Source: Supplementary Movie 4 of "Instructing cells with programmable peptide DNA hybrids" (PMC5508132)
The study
The authors attach peptides to a surface through complementary DNA strands, so that a signal can be added or removed, and test how cultured cells respond. One peptide is RGDS, derived from fibronectin; the DNA is anchored to alginate-coated glass.

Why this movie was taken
It is the comparison for movies of the same cells on RGDS surfaces. NIH-3T3 mouse embryonic fibroblasts are on alginate-coated glass carrying no peptide (label "Alginate"). Single panel, phase contrast, 20× lens, no fluorescent marker; live imaging in a stage incubator at 37 °C and 5% CO2. One image per minute; the printed clock (read as hours:minutes) runs from 00:30 to 05:51. The paper does not say what time zero is; it is probably the plating of the cells. Scale bar 40 µm.

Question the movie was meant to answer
How do the shape, spread area, attachment and position of fibroblasts on alginate without peptide behave over these hours?

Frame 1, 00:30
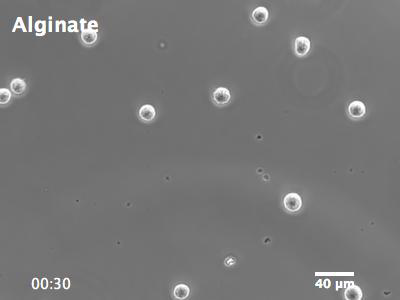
NIH-3T3 fibroblasts normally spread by gripping a surface through integrins, which bind motifs such as the RGDS of fibronectin. Bound integrins cluster and recruit talin, vinculin and focal adhesion kinase, linking to actin; Rac- and Arp2/3-driven actin assembly then pushes out lamellipodia, and myosin II pulls on the new adhesions. Alginate, a hydrated, negatively charged polysaccharide, offers integrins no ligand and resists protein adsorption, so this surface tests what the cells do without the RGDS signal. Any slow spreading would suggest that they find adhesive protein from serum or deposit their own fibronectin.

At 00:30 the fibroblasts are unspread. All eleven or so are compact and nearly spherical, about 18 µm across, and their bright rims and halos in phase contrast mean they are still thick bodies. None shows a lamella or filopodium at this resolution; the cell in the close-up has a smooth, circular outline, and only one near the top is slightly oval. Cortical actomyosin tension probably holds them round, as in suspended cells. Most sit singly, with one touching pair. If the clock starts at plating, roundness at half an hour is not yet diagnostic, since cells on adhesive surfaces may also be only beginning to spread. A single frame also cannot distinguish weak attachment from simple resting on the surface; later movement will help.

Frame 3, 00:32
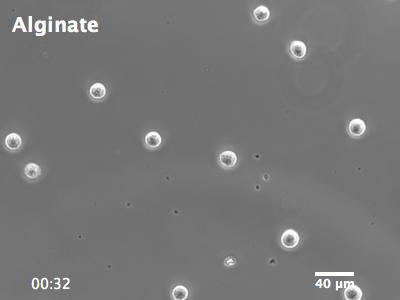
Most of the fibroblasts are not anchored to the alginate and are being carried passively, probably by gentle flow or thermal convection in the medium. Seven slide in roughly the same direction over two minutes, the slowest by nearly 20 µm, the central cell by about 65 µm and one cell at the left by about 85 µm. That reaches roughly 30 to over 40 µm/min, whereas crawling fibroblasts typically manage around 1 µm/min or less, and no cell shows a lamella to crawl with. Stage drift cannot explain it, because a few cells and some debris stay put while other particles drift along.

Differences in speed could reflect weak, nonspecific contacts or height above the surface, where flow is faster. Two cells near the bottom edge and two near the top, including the oval one, move only a few micrometres yet stay unspread, so being held there does not imply integrin-driven spreading. The touching pair separates because one partner is carried about twice as far as the other, so its contact was not a lasting cell–cell adhesion. The oval cell now looks rounder, perhaps because it rotated.

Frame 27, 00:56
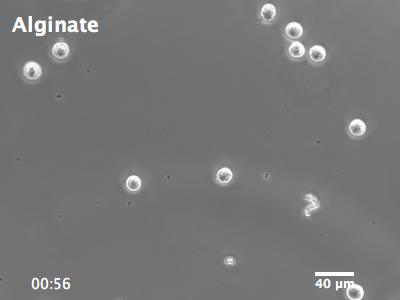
The alginate still gives these fibroblasts no lasting hold: by 00:56 the field has largely been restocked. Seven of the cells seen at 00:32 have been carried away, and new round cells enter at the top and travel the same way at roughly 20–30 µm/min. The flow has therefore persisted. One of the bottom-edge cells I called nearly stationary is among those lost, so its hold was temporary.

Four cells, two near the top, one at the right and one at the lower right, stay within a few micrometres of their places without spreading. Two newly arrived cells near the centre of the field also come to rest, one from 00:52 and its neighbour from 00:54, while a drifting clump passes on. This suggests weak, nonspecific contact, perhaps through adsorbed protein, without visible lamellipodia, although slower local flow could brake neighbours together.

Two other arrivals now lie against a held cell near the top. It may simply block their path, or cell–cell adhesion, possibly cadherin-based, may be starting; whether they stay together will help decide.

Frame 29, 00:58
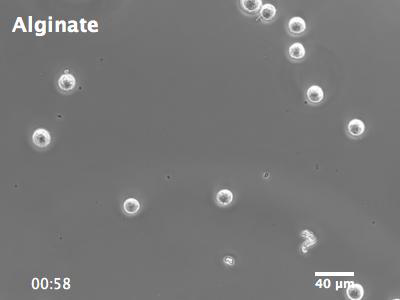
The fibroblasts' contacts with alginate break within minutes, so the cells move in a stop-and-go way. The two arrivals that had come to rest near the centre hold until 00:57, then travel about 22 and 21 µm by 00:58. Meanwhile the drifting clump keeps a near-constant 18–20 µm/min, so a general surge in flow is unlikely, although two neighbours letting go in the same minute leaves a local eddy possible. Otherwise the cells probably lose a few nonspecific bonds and then slide or roll, without integrin adhesions reinforced by talin and vinculin.

The group near the top also comes apart. One arrival is carried away immediately, and a gap of several micrometres opens between the other arrival and the held cell. This favours transient blocking over cadherin adhesion. Another cell now touches the neighbouring held cell.

All fibroblasts stay round without lamellae, including the four held ones. A small knob travels with one drifting cell; it could be a bleb or attached debris.

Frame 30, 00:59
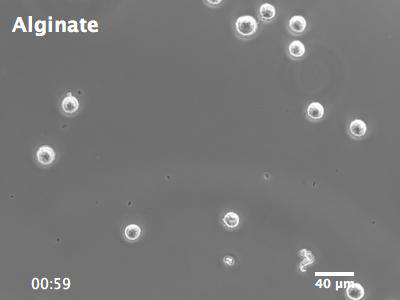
The fibroblasts still behave as loosely resting bodies: where they are not held, the medium carries them at about 17–27 µm/min, close to the drifting clump's 19 µm/min. The central cell, once freed, keeps going for about 24 µm, with no sign of re-attachment.

The cell that had touched a held neighbour near the top is swept about 22 µm past it, leaving a clear gap. That contact lasted too briefly to suggest mature cadherin adhesion. In contrast, the arrival beside the other held cell stays put, perhaps through weak contact with the alginate of its own or because its neighbour shelters it from flow.

The knob stays on the trailing side of its cell over about 23 µm. Rolling without slipping would have turned the cell by well over a quarter turn, so this one probably slides or floats just above the surface. The knob could still be a bleb or debris. Held and drifting cells alike remain round, without lamellae.

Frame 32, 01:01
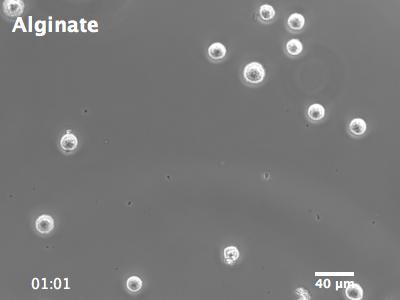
Two populations now coexist on the alginate: about six fibroblasts weakly held and about six carried by the medium, with a newcomer at the top. The drifters travel 34–70 µm in two minutes. The fastest, at left, reaches about 35 µm/min, while its nearby neighbour with the knob manages 19. Such a difference suggests that height in the flow or transient surface contact sets each cell's speed.

The two cells stacked near the top keep their separation, and a third below them stays put with no neighbour touching it. Contact with alginate alone can therefore hold a cell for at least two minutes, so sheltering is not required. Held cells shift by a few micrometres without consistent direction, perhaps rocking on loose contacts.

The central cell reaches a stationary particle and overlaps it, which could briefly obstruct it. The knob again stays mainly on the trailing side, favouring sliding over rolling. Even the held cells remain round without lamellae, so retention has not progressed to visible spreading.

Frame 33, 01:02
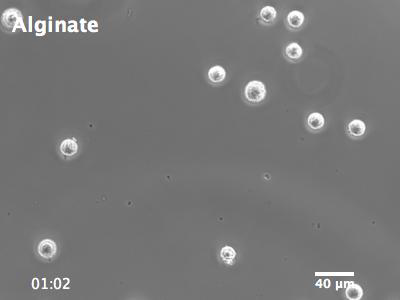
The fibroblasts' weak holds on alginate are still breaking and forming. The cell below the stacked pair, which I used as evidence that alginate alone can hold a cell, now slips about 9 µm, and the lower stacked cell slides 4–5 µm away from its steadier neighbour. Both were therefore held only for minutes, and the second loss further weakens the case for a cell–cell bond.

Other cells slow down. The cell with the knob drops from about 19 to 5–6 µm/min, and its knob swings roughly a third of a right angle around the rim. That suggests pivoting about an off-centre contact rather than rolling, unless the knob itself shifted. The central cell nearly stops where it overlaps the stationary particle, consistent with obstruction or nonspecific sticking.

Free cells still travel 20–25 µm, so the flow has not stopped. No cell shows a lamella, so these pauses give no sign of integrin-driven spreading.

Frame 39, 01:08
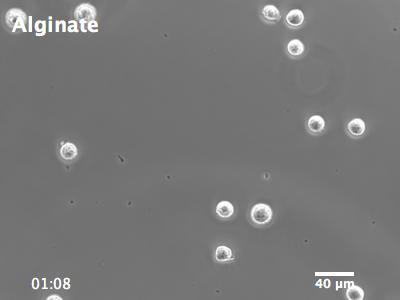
More of the fibroblasts are now held on the alginate, though only weakly: just two keep travelling, while about eleven stay put, wobble or creep. The flow is still running. The largest cell creeps 2–4 µm/min until 01:04, then lets go and travels about 30 µm/min. Its smaller neighbour, mostly at about 25 µm/min, is slightly slower, as expected if a bigger sphere's centre sits higher in near-surface flow.

The formerly fastest cell, at lower left, stops at the field edge from 01:05. The knobbed cell shifts back and forth by several micrometres while its knob swings through most of a right angle, supporting pivoting about a small, loose attachment.

The central cell stays within about 5–6 µm, briefly separating from the particle and then overlapping it again. Its slightly angular outline may be that overlap rather than a protrusion. No cell shows a clear lamella, so longer retention, probably nonspecific, has not led to visible spreading.

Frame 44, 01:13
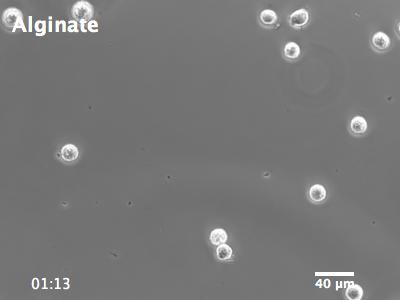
The fibroblasts' holds on alginate are still failing while the flow runs. One of the two neighbours at right barely moves until 01:09, then goes about 70 µm stop-and-go, at 7 to 26 µm/min, while its partner stays. The lower-left cell I called stopped is gone by 01:09, the largest leaves by 01:12, and a newcomer enters at about 22 µm/min.

The large cell's smaller companion slows from about 18 to 4 µm/min while still several micrometres short of the central cell, then creeps into contact. Blocking cannot explain that first braking; its own nonspecific contact or slower local flow could. Their touching is too recent to suggest cadherin adhesion.

The central cell's angular outline is indeed attached material, which swings partly clear as a granular tuft at 01:10–01:11.

One held cell near the top becomes oval by 01:11 and stays so, about 21 by 16 µm. It remains bright and thick, so this could be weakened cortical tension, a bleb or rotation, but not clear spreading.

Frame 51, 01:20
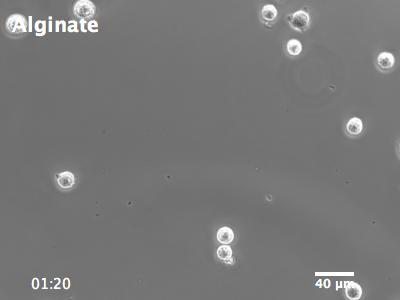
One fibroblast near the top may be making the first attempt at spreading on alginate. The oval cell becomes pointed on one side by 01:14 and angular by 01:16, then keeps several short projections through 01:20. It spans about 24 µm, and its body looks darker, suggesting a thinner cell. This weakens my rotation explanation. Actin protrusions may be gripping a patch of serum or self-made fibronectin, but blebbing, attached debris or early damage, which can also dim a cell in phase contrast, remain possible. No broad lamella is visible.

The other cells remain round. The newcomer at right travels about 19 µm by 01:14, then stops for at least six minutes, while the released cell continues at 18–25 µm/min and leaves by 01:19; flow alone therefore did not stop it. The knobbed cell creeps about 28 µm after 01:15, so its hold is slipping. In the central pair, the upper cell swings about 7 µm around the lower one and stays close, suggesting a loose contact rather than a firm junction.

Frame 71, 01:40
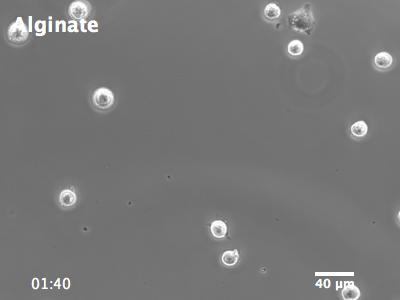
One fibroblast near the top has now spread on the alginate, while every other clearly visible cell stays round. Its bright body turns thin, grey and granular between 01:20 and about 01:30, and the angular cell reaches roughly 28 by 33 µm, then largely plateaus. Widening with several persistent corners favours actin-driven spreading with tension on fixed contacts over blebbing or debris; damage is less likely but not excluded. Because neighbours a few tens of micrometres away do not follow, the cause is probably local, such as a coating defect or adsorbed or self-made fibronectin engaging integrins.

Elsewhere retention still does not lead to spreading. The newcomer at right remains held and round, and the knobbed cell stays put until 01:33, then slips about 18 µm. A large new arrival averages 7–8 µm/min, then about 20, so flow and transient braking persist. The central pair separates gradually after 01:23 to a gap of over 10 µm, ruling out a lasting cell–cell junction.

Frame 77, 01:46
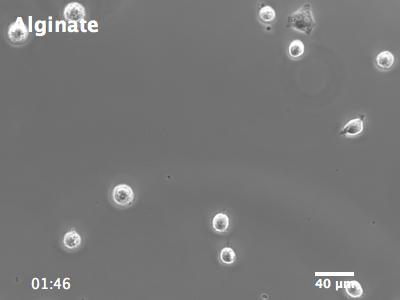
At least two more fibroblasts now probe the alginate with protrusions, but only one keeps its new shape. The right-hand cell that has stayed near its place since the start, below the still-round newcomer, puts out a thin process by 01:41, another on the opposite side by 01:42, and by 01:46 is a spindle about 32 µm long. The upper cell of the central pair turns pointed, then angular by 01:43–01:44, but rounds up by 01:46. Probably actin drives these extensions and myosin II tension tears the weaker contacts loose. The rounded cell ends roughly 7 µm upstream, suggesting that it pulled itself rather than being dragged.

These cells lie more than 100 µm from the first spread cell and from each other, so my single-local-defect explanation is weaker; gradual build-up of serum or self-made fibronectin fits better, though scattered patches remain possible. More than an hour of resting in one spot came before the spindle's first process, which suits slow build-up beneath the cell. The first spread cell keeps its corners, making damage less likely.

Passive transport continues: the large round cell covers about 100 µm, and the left-hand cell carrying small appended material slips about 43 µm.

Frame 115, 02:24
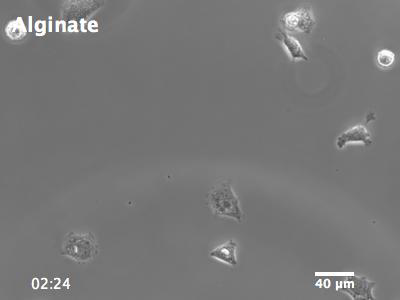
Spreading on peptide-free alginate is no longer exceptional. About six of the previously round fibroblasts change shape between 01:46 and 02:24, at staggered times, leaving only two isolated round cells. The upper central cell fails before it succeeds: it bears spikes by 01:52, flattens partly at 01:55–01:59 and draws back to a spiky sphere by 02:01. From about 02:05 to 02:11 it then flattens abruptly, eventually spanning about 35 by 40 µm. The lower-left cell goes from pointed to star-shaped to a thin disc. Spikes followed by flattening suggest that actin protrusions find discrete anchors and the membrane fills in between them; the failed attempt suggests that early anchors do not all bear myosin II tension. On ordinary adhesive surfaces the fast phase of fibroblast spreading lasts 5–20 minutes [PMC6310885], so this cell's machinery seems normal once its anchors hold. Such widespread spreading makes rare defects unlikely; adsorbed serum protein or self-made fibronectin, probably through integrins, fits better.

A dark particle still drifts at roughly 9 µm/min, yet the spread cells hold, and the upper central cell ends about 20 µm upstream, so their anchorage is now active.

Spreading is uneven: the lower central cell remains a small triangle around a compact bright body. The spindle becomes a crescent and sends a thin strand upstream, whose widened tip moves about 8 µm outward between 02:19 and 02:24, so it is probably extending rather than trailing. One round cell reaches the first spread cell by 01:52 and comes to overlap it; this lasting contact could involve cadherin or neighbour-deposited matrix.

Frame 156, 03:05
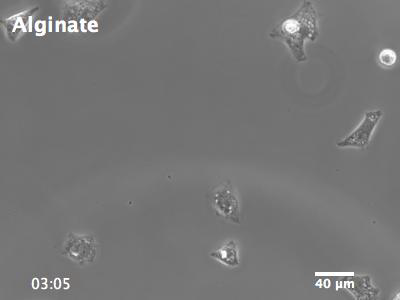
Spreading on peptide-free alginate is now giving way to slow reshaping around contacts that hold. The upper-left round fibroblast spreads between 02:31 and 02:38 into an angular cell that comes to measure about 40 µm, leaving one isolated cell still round among those followed; that cell only wobbles by a few micrometres.

The crescent cell completes its upstream extension: the strand's fan-shaped tip advances only a few micrometres more and then holds, while the strand thickens and the body fills in toward it by 02:31, producing a tapered cell over 50 µm long. Probably the tip had adhered and actin widened the process, while myosin II tension keeps the sides taut.

The elongated cell just below the first spread cell, itself round until about 02:10, joins that cell's outline by 02:31 and stays. This persistence makes cadherin-based adhesion more plausible, but simple overlap remains possible. The round cell on them has still not flattened.

Spread area is limited: the lower triangle and left-hand disc barely change, and the upper central cell narrows somewhat, suggesting that sparse adhesive protein restricts further spreading.

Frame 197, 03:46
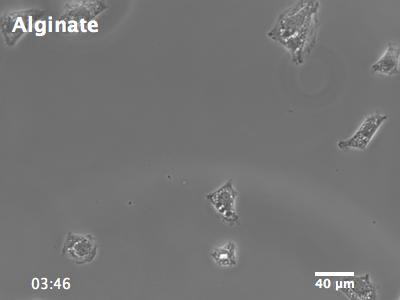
The last two round fibroblasts now flatten, so on peptide-free alginate adhesion is delayed rather than prevented. The isolated cell at right is still round at 03:12 and slightly oval by 03:19. By 03:26 it has a pointed corner and a straight lower edge while its body is still bright and thick, and by 03:46 it is thin and grey. This again fits actin protrusions anchoring first, with the cell body sinking down afterwards. After such a long wait, flattening takes only about 20–30 minutes, suggesting that finding enough anchorage, not the spreading machinery, is the slow step.

In the cluster near the top, the first spread cell and the elongated one below it close the notch between them by about 03:15, while the round cell on them is still bright. That cell then turns oval and dims from 03:17 and is no longer distinct by 03:32. It probably spread among or over its neighbours, whose edges had already merged, although their borders cannot be resolved.

The tapered cell reshapes its corners while its ends move only a few micrometres, and the left-hand disc barely changes. The lower central cell stays small, about 30 µm across, around its compact bright body, so anchorage probably still varies locally.

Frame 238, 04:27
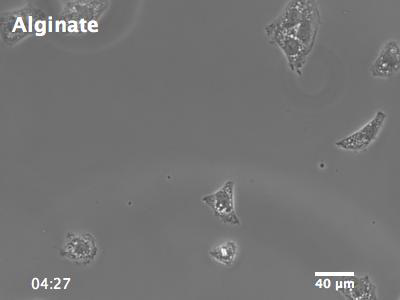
The fibroblasts are now firmly attached and reshape between anchored corners without travelling far. A dark particle, if the same one in successive views, still drifts at about 10 µm/min, yet no followed cell is swept away.

The tapered cell shows this best. Its upper-left flank draws in by 03:53, short projections appear on the opposite side around 04:00, and that side fills in by 04:13, while its tips shift only about 5 µm. Probably adhesions fix the tips, myosin II pulls the free flank into an arc, and actin pushes out the other side.

The last isolated cell to flatten keeps spreading, losing its straight lower edge and halo to become a dim oval. The cluster near the top extends about 10 µm downward, and bright lines inside it now suggest borders between cells, supporting my view that the round cell joined its neighbours; a cadherin bond remains unproven.

The left-hand disc barely changes. The lower central cell stays small, and the compact bright body inside it shifts and rotates independently of the outline, so it is probably a refractile vacuole or ingested particle; anchorage probably remains limited there.

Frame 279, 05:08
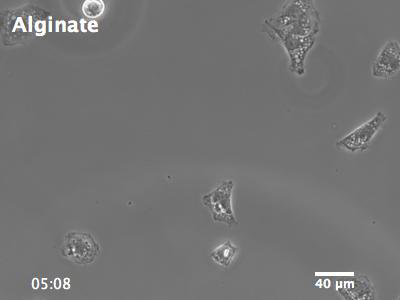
One fibroblast at the top edge, spread beside the upper-left cell, abruptly rounds up, probably to enter mitosis. It is still grey and flattened at 04:49, draws in at 04:50 and is a bright, thick oval by 04:51; over the next 15 minutes or so it becomes a sphere about 22 µm across. In mitosis, CDK1 activity disassembles most focal adhesions while RhoA-driven cortical myosin and rising osmotic pressure round the cell. A collapse within about two minutes suggests that few contacts were left to restrain it, followed by slower shaping under cortical tension. Detachment or early death could look similar; no division or sustained blebbing is visible by 05:08. It stays within a few micrometres although a dark particle drifted at about 6 µm/min shortly before (04:28–04:41), so it is probably still tethered, perhaps by retraction fibres too fine to see here.

The other fibroblasts remain anchored and reshape locally: the upper central cell broadens at its lower-left corner around a persistently concave right flank, while the tapered cell's tips barely move. The bright body in the lower central cell keeps shifting and rotating independently of the outline, again as expected of an inclusion rather than of cell thickness.

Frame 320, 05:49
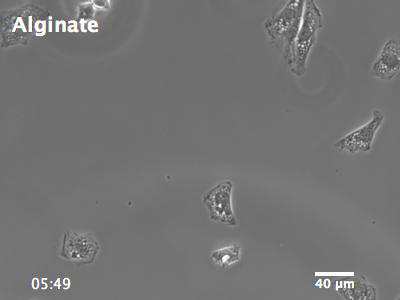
The rounded fibroblast at the top edge divides, confirming mitosis over detachment or death. It stays spherical until 05:27, lengthens sideways at 05:28, probably as anaphase begins, is pinched by a furrow at 05:30 and is two smaller bright cells by 05:31, consistent with RhoA and myosin II constricting a cleavage furrow. By 05:42 the lower daughter is losing its roundness, and from about 05:46 it is grey and angular; the other is partly out of view. Respreading starts within about 10–15 minutes of cleavage, whereas the first cells waited an hour or more. In other cultured cells daughters respread along retraction fibres into the mother's footprint [PMC7614879], and fibres or matrix left by this mother may likewise provide ready anchorage.

In the cluster near the top, a bright seam lengthens from 05:22 until two elongated cells lie side by side. This confirms a border, but it could be a narrow gap, so it does not establish cadherin adhesion; the third cell is not distinguishable.

Other cells reshape without leaving their places. The lower central cell widens sideways while its bright inclusion dims and brightens again, and the left-hand disc gains a straight edge from about 05:46, too recent to tell a new anchored border from a passing fold.

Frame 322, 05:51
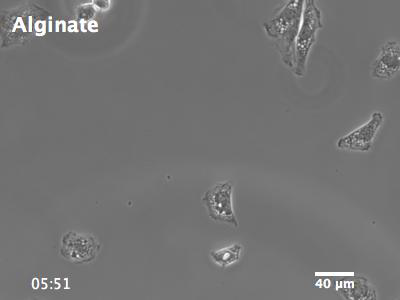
The fibroblasts remain anchored over these last two minutes and only test their edges. The left-hand disc loses its straight flank and corner by 05:50 and becomes rounded and scalloped, so that edge was probably a brief fold or a weak contact that failed. The tapered cell's left tip blunts by a few micrometres, while the upper central cell sharpens its lower corner beside its still concave flank. Such small, local shifts fit short-lived actin protrusion and myosin II retraction around adhesions that hold.

The lower daughter softens its corners at 05:50 but stays dark and thin-looking and is angular again at 05:51, while its sister is still brighter and rounder. Its respreading therefore seems to be continuing, unevenly, ahead of its sister's.

Overall, these cells start round and easily swept away, then attach and spread over hours, so peptide-free alginate delays adhesion without preventing it. The anchor is probably serum protein or self-made fibronectin, but this unlabelled movie cannot identify it.

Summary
Fibroblasts normally spread when integrins bind a ligand, recruit talin and link to actin, so that protrusions push out and myosin II pulls on adhesions that hold. Alginate offers no such ligand. From 00:30 to about 01:10 the cells stayed round, about 18 µm across, and many were carried by the medium, often at 20–30 µm/min, pausing on contacts that soon failed. One cell near the top became angular by about 01:16 and thin by about 01:30. Others began probing around 01:41–01:46, and about six more changed shape between 01:46 and 02:24. Spikes commonly anchored first and the body flattened afterwards, probably as actin filled in between contacts; one cell partly flattened and recoiled at least once before it succeeded. The last isolated round cell flattened between about 03:17 and 03:46. Anchored cells then reshaped locally without travelling far. One rounded up within about two minutes at 04:49–04:51 and divided at 05:28–05:31. The missing ligand was probably supplied by serum protein or self-made fibronectin, but no molecule was labelled.

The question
Without peptide, the fibroblasts are at first round, weakly held and displaced by flow (00:30–01:01). They then attach and spread at staggered times (01:14–03:46) and largely keep their places, with limited, uneven area: about 35–45 µm across for the upper central cell and about 55 µm long for the tapered cell, while the lower central cell stays small (03:46, 05:51). Alginate therefore delays adhesion but does not prevent it. In the companion RGDS movie at the same magnification, about a quarter of some 24 cells are already angular or spread at 00:30 and about 70% at 01:40, against none of eleven and one of about twelve here; by 03:46 nearly all are spread on both. The difference is thus mainly an earlier start. It rests on one field each, time zero and flow may differ, many early cells here were swept away, and another alginate movie of the same study already shows elongated cells at its 00:30.

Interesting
First, cells wait one to three hours yet can flatten in about 5–30 minutes, and the fastest (02:05–02:11) matches the 5–20 minute fast phase reported for fibroblasts on adhesive surfaces [PMC6310885]. Finding anchorage, rather than the spreading machinery, may be the slow step. I am fairly confident of the timing, but not of the source. On iron-linked alginate, serum vitronectin is a major factor in fibroblasts' first adhesion, whereas calcium alginate adsorbs protein poorly [PMC3532874]. Serum-free medium, fibronectin-deficient cells, integrin-blocking antibodies and staining for both proteins over time would test it.

Second, the dividing cell rounded up but stayed in place, and its lower daughter was grey and angular within about 15 minutes of cleavage. Retraction fibres, which guide daughters' respreading in other cultured cells [PMC7614879], may tether mitotic cells even here. The division is clear and early respreading likely, but the tethering is a guess. Membrane or integrin labelling, longer imaging and gentle flow would help.

Third, the lower central cell met a particle at about 01:01, carried a granular tuft, and later stayed small with a bright inclusion that moved independently of its outline. It may have engulfed the material, or the inclusion may be a vacuole; confidence is low. Fluorescent particles and lysosomal or fluid-phase dyes would distinguish these.

